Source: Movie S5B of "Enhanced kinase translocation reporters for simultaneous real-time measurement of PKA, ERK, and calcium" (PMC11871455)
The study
The authors build kinase translocation reporters, fluorescent proteins designed to shift between nucleus and cytoplasm according to the activity of one kinase, and test them in live cells with activators and inhibitors of the PKA and ERK pathways.

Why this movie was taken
It follows the ERK reporter in a HEK293 line stably co-expressing an ERK reporter (eERK-KTR1.2/emiRFP670), a PKA reporter (ePKA-KTR1.2/tdTomato) and a blue ER marker. Only the ERK reporter is shown, in orange (single panel); Movie S5A shows the PKA reporter. By design, low ERK activity favours the nucleus and high activity the cytoplasm. Agents were added in turn: EGF (growth factor upstream of ERK) at 3 min, Fsk (forskolin, raises cAMP to activate PKA) at 23 min, VX11e (ERK inhibitor) at 43 min, H89 (PKA inhibitor) at 68 min. On-screen labels list the agents added. Widefield, 20x objective, 37 °C, one image per minute; printed clock (h:min:s) runs 00:00:00 to 01:38:00. No scale bar is visible in the frames supplied.

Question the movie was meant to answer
Does the reporter's distribution between nucleus and cytoplasm change after each addition, and if so, how fast and in which cells?

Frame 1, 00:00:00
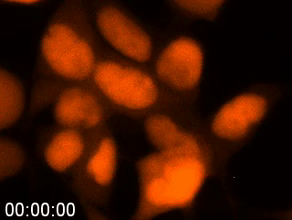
These HEK293 cells carry a reporter that turns ERK activity into location. In kinase translocation reporters generally, an ERK docking site recruits the kinase, and phosphorylation weakens a nuclear import signal while favouring export, so the emiRFP670-tagged protein moves to the cytoplasm. Phosphatases reverse this, so the distribution at any moment reflects the balance between ERK and phosphatase activity, with a lag for transport through nuclear pores. EGF should drive ERK through EGFR, Ras, Raf and MEK, and VX11e should block ERK itself. Forskolin and H89 test whether raising or inhibiting PKA alters the ERK readout, through pathway crosstalk or imperfect reporter specificity.

Before any addition, ERK activity is low in nearly all these cells: the reporter fills smooth oval or indented nuclei, while the surrounding cytoplasm is barely above background. Import is therefore outpacing export, as expected of an unphosphorylated reporter. Nuclei differ in brightness, probably because cells express different amounts of reporter, so the nuclear-to-cytoplasmic ratio matters more than intensity. The brightest cell sits in a crowded clump where signal also extends beyond the nucleus; this could be higher basal ERK activity, but overlapping cells and out-of-focus light in widefield make that uncertain.

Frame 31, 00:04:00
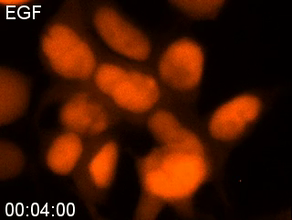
One minute after EGF, the pathway has probably begun to signal, but the ERK reporter has not yet clearly moved. Nuclei remain about five times brighter than cytoplasm or more in most cells, as they were through the three untreated minutes, which supports a stable low-ERK baseline. In other cells, EGFR-to-ERK signalling starts within a minute or so, but the kinase must still phosphorylate a large reporter pool, which then has to be exported, so a lag is expected.

The cells also look reshaped between 3 and 4 min: the central nucleus becomes more pinched, and the lower body of the bright clump draws upward, leaving short processes below. EGF can remodel actin and contractility through Rac, Rho and PI3K this quickly, but handling is the likelier cause here. The whole field was displaced when EGF went in and then realigned onto the cells, so a new focal plane through a lobed nucleus and a tall clump would give the same picture. These shapes should not be read as an EGF response.

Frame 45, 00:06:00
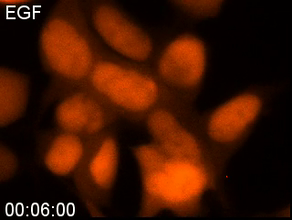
ERK activity now appears to be outpacing the phosphatases, and the reporter is starting to leave the nuclei. The far-right nucleus already dims slightly at 5 min; by 6 min the central and upper-left nuclei have lost roughly 15 to 20% of their signal while the cytoplasm around them brightens slightly. This puts the first visible shift about 2 to 3 min after EGF, a lag that fits phosphorylation of the pool followed by nuclear export. Every nucleus is still brighter than its cytoplasm, so export is at an early stage. The cytoplasmic gain is faint, probably because the exported protein spreads through a larger volume.

Cells differ: the two small lower-left nuclei dim by less than 10%, and the bright clump is too overlapped to judge.

The central nucleus loses its pinch and the clump's bright core settles downward again as the field returns to its earlier plane, so the shape changes seen at 4 min were not a sustained contraction and were most likely a handling disturbance.

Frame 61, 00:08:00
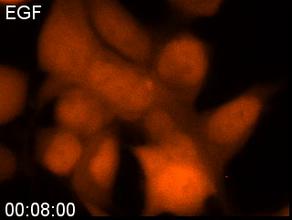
ERK activity is now driving net export of the reporter in most of these cells. Nuclei dim while the cytoplasm brightens, with the larger cytoplasmic gain between 7 and 8 min. In the upper-left and central cells, five minutes after EGF, a nuclear excess of about fivefold or more has fallen to about twofold or less, and the nuclear outline is fading. The reporter now fills the upper-left cell out to its border, where a narrow dark gap still separates it from its neighbour, so defocus alone is a poor explanation.

The response is graded. The upper-right, far-right and two small lower-left nuclei still stand out, the lower-left pair most strongly, though their cytoplasm has also brightened. They may differ in EGF receptor level, ERK-to-reporter ratio or export rate. The body around the clump's bright core has brightened too, suggesting that this cell responds despite the overlap. The faint cell low on the left edge is also losing its nuclear signal.

A small bright spot persists at one end of the central nucleus as the surrounding signal falls; it is possibly a reporter aggregate or vesicle that does not exchange freely.

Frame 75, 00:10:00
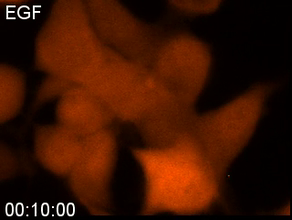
ERK activity has now driven export in the slower cells too, so nearly the whole group has responded seven minutes after EGF. The upper-right and far-right nuclei fade steadily from 8 to 10 min, while the two small lower-left nuclei stay distinct at 9 min and then largely merge into brighter cytoplasm. Their lag behind the upper-left and central cells is only about two minutes, so the earlier differences were mainly of timing. Slower ERK activation, or more reporter per active kinase, could explain it.

The brightest cell has also responded: its bright core, now readable as a nucleus, evens out with the cell body by 10 min. Its brightness therefore probably reflects high expression more than high basal ERK activity.

No nucleus is clearly darker than its cytoplasm yet. Widefield adds cytoplasmic signal from above and below the nucleus, so true export may be further along. The rounded left-of-centre cell still keeps a modest nuclear excess.

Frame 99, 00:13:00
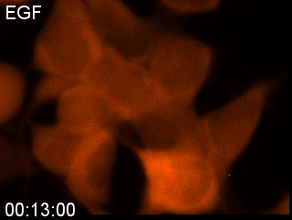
ERK activity is still holding export above import, and by ten minutes after EGF most cells have reached or passed equality, leaving nuclei dimmer than the cytoplasm in several. The brightest cell and the dim cell above it are among the first: at 11 min each begins to show a dim oval within a brighter body. The upper-left cell is still nearly even then, and its nucleus is clearly outlined by brighter cytoplasm by 12 to 13 min. In the lower-left pair, one nucleus becomes a dim oval beside a bright cytoplasmic crescent mainly between 12 and 13 min, while its partner is only near equality. Their late start therefore did not prevent strong export, and the brightest cell's inversion supports a full response despite high expression.

The rounded left-of-centre cell loses most of its nuclear excess. The upper left-edge cell keeps a bright body with little change, perhaps because of weaker signalling or overlying cytoplasm, but the faint cell below it has lost about half its nuclear signal, so cells at this edge do respond.

Continued depletion shows that the reporter pool has not reached steady state. It does not show that ERK is still rising, because nuclear transport lags kinase activity.

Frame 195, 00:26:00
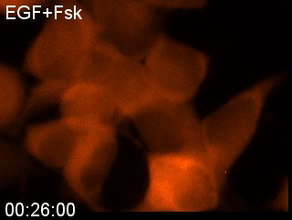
ERK activity is holding export above import throughout the second ten minutes of EGF, and the reporter pool approaches a steady state. Nuclei empty mostly by 17 to 19 min, when the upper-left, central, upper-right, far-right and lower-left cells, and the brightest one, all show dim nuclei ringed by brighter cytoplasm. Depletion then deepens only slightly to about 21 to 23 min, most in the far-right cell and the slower lower-left cell, so ERK and phosphatases are probably near balance. The upper left-edge cell and the rounded left-of-centre cell stay closer to even, so their response is weaker or masked by overlying cytoplasm.

Forskolin is acting: in the paired recording of these cells, the PKA reporter is already leaving several nuclei by 26 min. The ERK reporter does not switch back, and the far-right and lower-left nuclei stay depleted, but depletion passes its maximum and eases in most cells between 23 and 26 min. The first step coincides with a jolt of the field at the addition, so part of it could be a focus shift. The upper-right cell also becomes more angular; PKA can alter Rho-driven contractility, but that same jolt is an equally good explanation.

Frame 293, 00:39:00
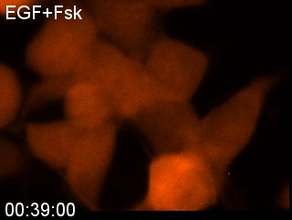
The balance is now tipping away from ERK, and the reporter is drifting back into the nuclei at very different rates. The upper-left cell passes equality at about 32 min and has a modest nuclear excess by 39 min. In the lower-left pair, depletion holds until about 32 min and then fades: one nucleus is slightly brighter than its cytoplasm by 39 min, the other still dimmer. The central and upper-right cells are close to even, and the far-right nucleus recovers more gradually. The brightest cell scarcely changes: its nucleus still lies as a dimmer region beside brighter cytoplasm, so ERK activity there still holds the reporter out.

This slow return, much slower than the EGF response, probably reflects falling ERK activity as phosphatases act. In HEK293 cells under sustained EGF, ERK activity is transient on average but decays at different times in different cells [PMC6057930]. Forskolin can contribute: in HeLa cells it reversed EGF-driven ERK activity within about 15 min [PMC5247693]. The paired recording shows PKA strongly active here, but without an EGF-only control the two causes cannot be separated.

The brightest and rounded left-of-centre cells also become rounder, consistent with altered contractility or adhesion.

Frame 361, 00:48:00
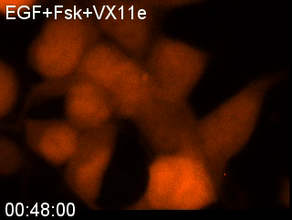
Blocking ERK lets phosphatases and nuclear import win, so the reporter now moves back into nuclei that were still holding it out. The return was already under way before the inhibitor: by 43 min the upper-left cell and one of the lower-left pair have nuclei about 1.6 times as bright as their cytoplasm, and these cells continue at much the same rate after VX11e. The drug's effect is clearest where the return had been slow or stalled. In the brightest cell the nucleus stays dimmer than its cytoplasm until 43 min, begins to refill within one to two minutes of VX11e, and passes equality at about 47 min. The central, upper-right, far-right and dim cells also speed up several minutes before 48 min, as nuclei brighten or cytoplasm dims, which favours redistribution over a focus change.

This acceleration implies that residual ERK activity was still holding reporter in the cytoplasm of those cells. VX11e inhibits ERK catalysis directly, leaving dephosphorylation and nuclear transport to set the pace. The lower-left pair was already returning at least as fast, so its ERK activity had probably already fallen far.

The field is jolted again at 44 min, so small one-minute steps in nuclear brightness then should not be over-read.

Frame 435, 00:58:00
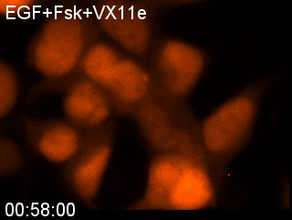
With ERK blocked, phosphatases and nuclear import now dominate throughout the group, and the cells that started furthest out catch up. The upper-right nucleus sharpens from about 52 min, and the far-right nucleus becomes a distinct oval by 54 to 56 min. The dim cell above the brightest one shows a faint elongated nucleus by 58 min. In the brightest clump, a bright core separates from the surrounding body from about 51 min. From VX11e, most cells cover half of their remaining nuclear gain in about 4 to 9 min, so they differ less in pace than in how much reporter was still outside when ERK was blocked.

The cytoplasm dims as nuclei brighten, so reporter is being relocated rather than lost. The far-right cell's faint extension remains visible, so its apparent narrowing is largely cytoplasmic emptying, not retraction.

In the paired recording, the PKA reporter stays largely cytoplasmic in several of these cells over the same minutes, so PKA is still active, yet it does not hold the ERK reporter out once ERK is inhibited. That supports ERK specificity. The central nucleus's persistent spot now lies at its rim, making a perinuclear vesicle or aggregate more likely than an intranuclear one.

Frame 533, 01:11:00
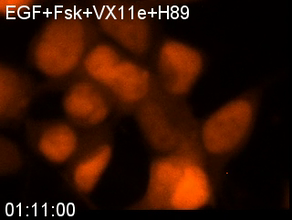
With ERK still blocked, the reporter has largely settled into a low-ERK distribution, and import holds it in the nuclei. From 58 to 66 min most cells change little, apart from slightly sharper nuclei such as the lower-left wedge-shaped one and the far-right oval. That points to a small remaining gain or better focus, and most re-entry was therefore complete within about 15 min of VX11e.

Three minutes after H89, these nuclei remain bright and their cytoplasm dim. This is a weak test: the ERK reporter was already nuclear, so a further fall in ERK activity could hardly show, and in the paired recording the PKA reporter is still mostly cytoplasmic in the upper-left, dim and brightest cells at 71 min, with only a small move back. H89 has therefore only begun to take effect.

The upper left-edge cell is the exception: its nucleus keeps a fairly clear border at 66 min, but its signal begins to spread at 67 to 68 min and is dimmer and wider by 69 min. Because the spread starts before the H89 label appears, H89 is unlikely to have triggered it. Nuclear envelope breakdown at mitotic entry could mix the compartments this quickly, but movement out of focus or local export is also possible.

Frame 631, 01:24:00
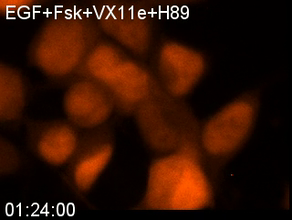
With ERK still blocked, import keeps most of the reporter in the nuclei, and 16 minutes after H89 there is no group-wide export. The lower-left pair, upper-right and far-right cells keep bright nuclei and dim cytoplasm. H89 is now acting: in the paired recording, the PKA reporter is partly back in several nuclei by 84 min. Reduced PKA activity therefore does not restore ERK signalling in these cells.

A subset drifts the other way, starting about when H89 was added. In the upper-left, central, brightest and rounded left-of-centre cells, the nuclear excess shrinks by roughly a quarter. The rounded cell becomes rounder and its nucleus blends into the body, and the brightest cell's core loses contrast as the body beside it stays bright. Cytoplasm brightens slightly beside the upper-left and central nuclei, so photobleaching alone cannot explain the loss of contrast. Rounding, which stacks cytoplasm over the nucleus in widefield, or defocus is a likely cause; H89 also inhibits other kinases, including ROCK [PMC6391403], so a shape effect is plausible, and weak re-export is possible.

The upper left-edge cell, diffuse since about 69 min, regains a sharper, smooth border by 84 min. That fits mitotic rounding, but also a return to focus, so the suggested envelope breakdown remains unproven.

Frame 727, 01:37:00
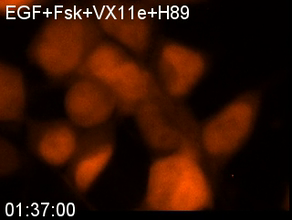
With ERK still blocked, import and phosphatases keep the reporter mainly nuclear to the end, and 29 minutes after H89 there is no group-wide export. The lower-left pair, upper-right and far-right nuclei still stand out from dim cytoplasm, so the low-ERK state is stable even though EGF is not listed as removed.

The slow drift continues in a subset. The rounded left-of-centre cell becomes more even, keeping only a faint off-centre nuclear excess, and the brightest cell's core stays blended into its body. The upper-left cell dims and its nuclear edge softens, and the central nucleus also loses contrast. In the upper-left, central and brightest cells, the nuclear excess is now about a third below its level when H89 was added, while the lower-left pair has changed little. Bleaching may dim every cell but would not by itself lower this ratio. Rounding or defocus remains a likely cause; slight re-export, through waning inhibition or stress signalling, is possible, but it is far weaker than the EGF response.

The upper left-edge cell neither rounds further nor divides, keeping a rather straight border against the gap beside it. That weakens the mitotic reading without excluding it, and makes a focus or shape change more likely.

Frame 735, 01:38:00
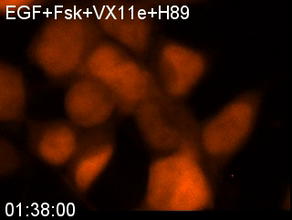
The system does not visibly change in this last minute: with ERK still blocked, import and phosphatases keep the reporter in its low-ERK distribution 30 minutes after H89. The lower-left pair, upper-right and far-right cells still have nuclei brighter than their cytoplasm, while the rounded left-of-centre, upper-left, central and brightest cells stay as blended as they were a minute ago, so their drift is slow and not a late burst of export.

Over the whole movie, only EGF drove a clear, group-wide export. A slow return began at about 23 to 24 min in most cells, and VX11e sped it up wherever reporter was still held out, completing it within about 15 minutes. This fits a reporter governed by ERK. Forskolin and H89 both acted on PKA in the paired recording of these cells but produced no abrupt, group-wide shift here. Forskolin's effect overlaps with EGF adaptation, and H89 was added when ERK was already blocked, so this sequence cannot rule out modest PKA effects on ERK signalling.

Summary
These HEK293 cells read ERK activity through a shuttling protein: ERK phosphorylation favours its export, while phosphatases restore its import. At 0 to 3 min ERK was low and the reporter filled the nuclei. After EGF at 3 min, ERK overcame the phosphatases: the reporter began leaving nuclei by 5 to 6 min, reached near equality at about 10 to 15 min, and left most nuclei dimmer than cytoplasm, deepest at about 19 to 23 min. From 23 to 24 min, as forskolin was added, the reporter drifted back at very different rates: by 43 min two cells had a clear nuclear excess, while the brightest was still depleted. EGF adaptation, PKA inhibition of Raf, or both could explain this. VX11e at 43 min blocked ERK and sped re-entry within minutes wherever reporter was still held out; re-entry was largely complete by 58 min. After H89 at 68 min most cells kept nuclear reporter to 98 min, with slow blending in a subset. Brief shape changes at each addition coincide with a jolt of the field and should not be read as drug responses.

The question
The movie answers this partly: clearly for EGF and VX11e, poorly for forskolin and H89. EGF drove export in nearly all cells within 2 to 7 min (compare 0 and 10 min), with cells spread over only about two minutes; the upper left-edge cell responded weakly or was masked. VX11e's effect is clearest in the brightest, central, upper-right and far-right cells (compare 43 and 53 min); half of the remaining return took about 4 to 9 min. The upper-left and lower-left cells were already returning before it. Forskolin was followed by slow, partial return, inseparable here from EGF adaptation. H89 produced no group-wide export, but ERK was already blocked. The paired recording of the same cells shows that PKA did respond: its reporter left nuclei after forskolin and partly returned 10 to 20 min after H89.

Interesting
First, what ended the EGF response? The return started about 20 min after EGF. In the companion movie with forskolin given before EGF, forskolin alone did not move the ERK reporter, EGF still drove export, and depletion held until about 20 min after EGF, with return following once H89 was added. That suggests adaptation contributes whichever way PKA is pushed. HEK293 cells do adapt to sustained EGF at different rates [PMC6057930], but forskolin reversed EGF-driven ERK activity in HeLa cells [PMC5247693], so both may act. Confidence is moderate to low: few cells, and each return coincided with an addition. EGF-only and vehicle-addition cultures, with phospho-ERK measured, would decide.

Second, cells seemed to respond to VX11e at different speeds mainly because they started from different places. ERK had probably already fallen in the lower-left pair, which did not accelerate, but not in the brightest cell, which turned within one to two minutes. Giving VX11e at 23 min, before the return, would test this.

Third, after about 69 min the upper-left, central, brightest and rounded left-of-centre cells lost roughly a fifth to two-fifths of their nuclear excess, while the lower-left pair kept it. The drifting cells express more PKA reporter than the lower-left pair in the paired recording, which may be chance. Bleaching alone would not change the ratio. Rounding or defocus is likely, H89 acting on other kinases such as ROCK [PMC6391403] is possible, and weak re-export is a low-confidence alternative. Confocal stacks with a nuclear marker, a non-phosphorylatable reporter and a no-H89 control would decide.

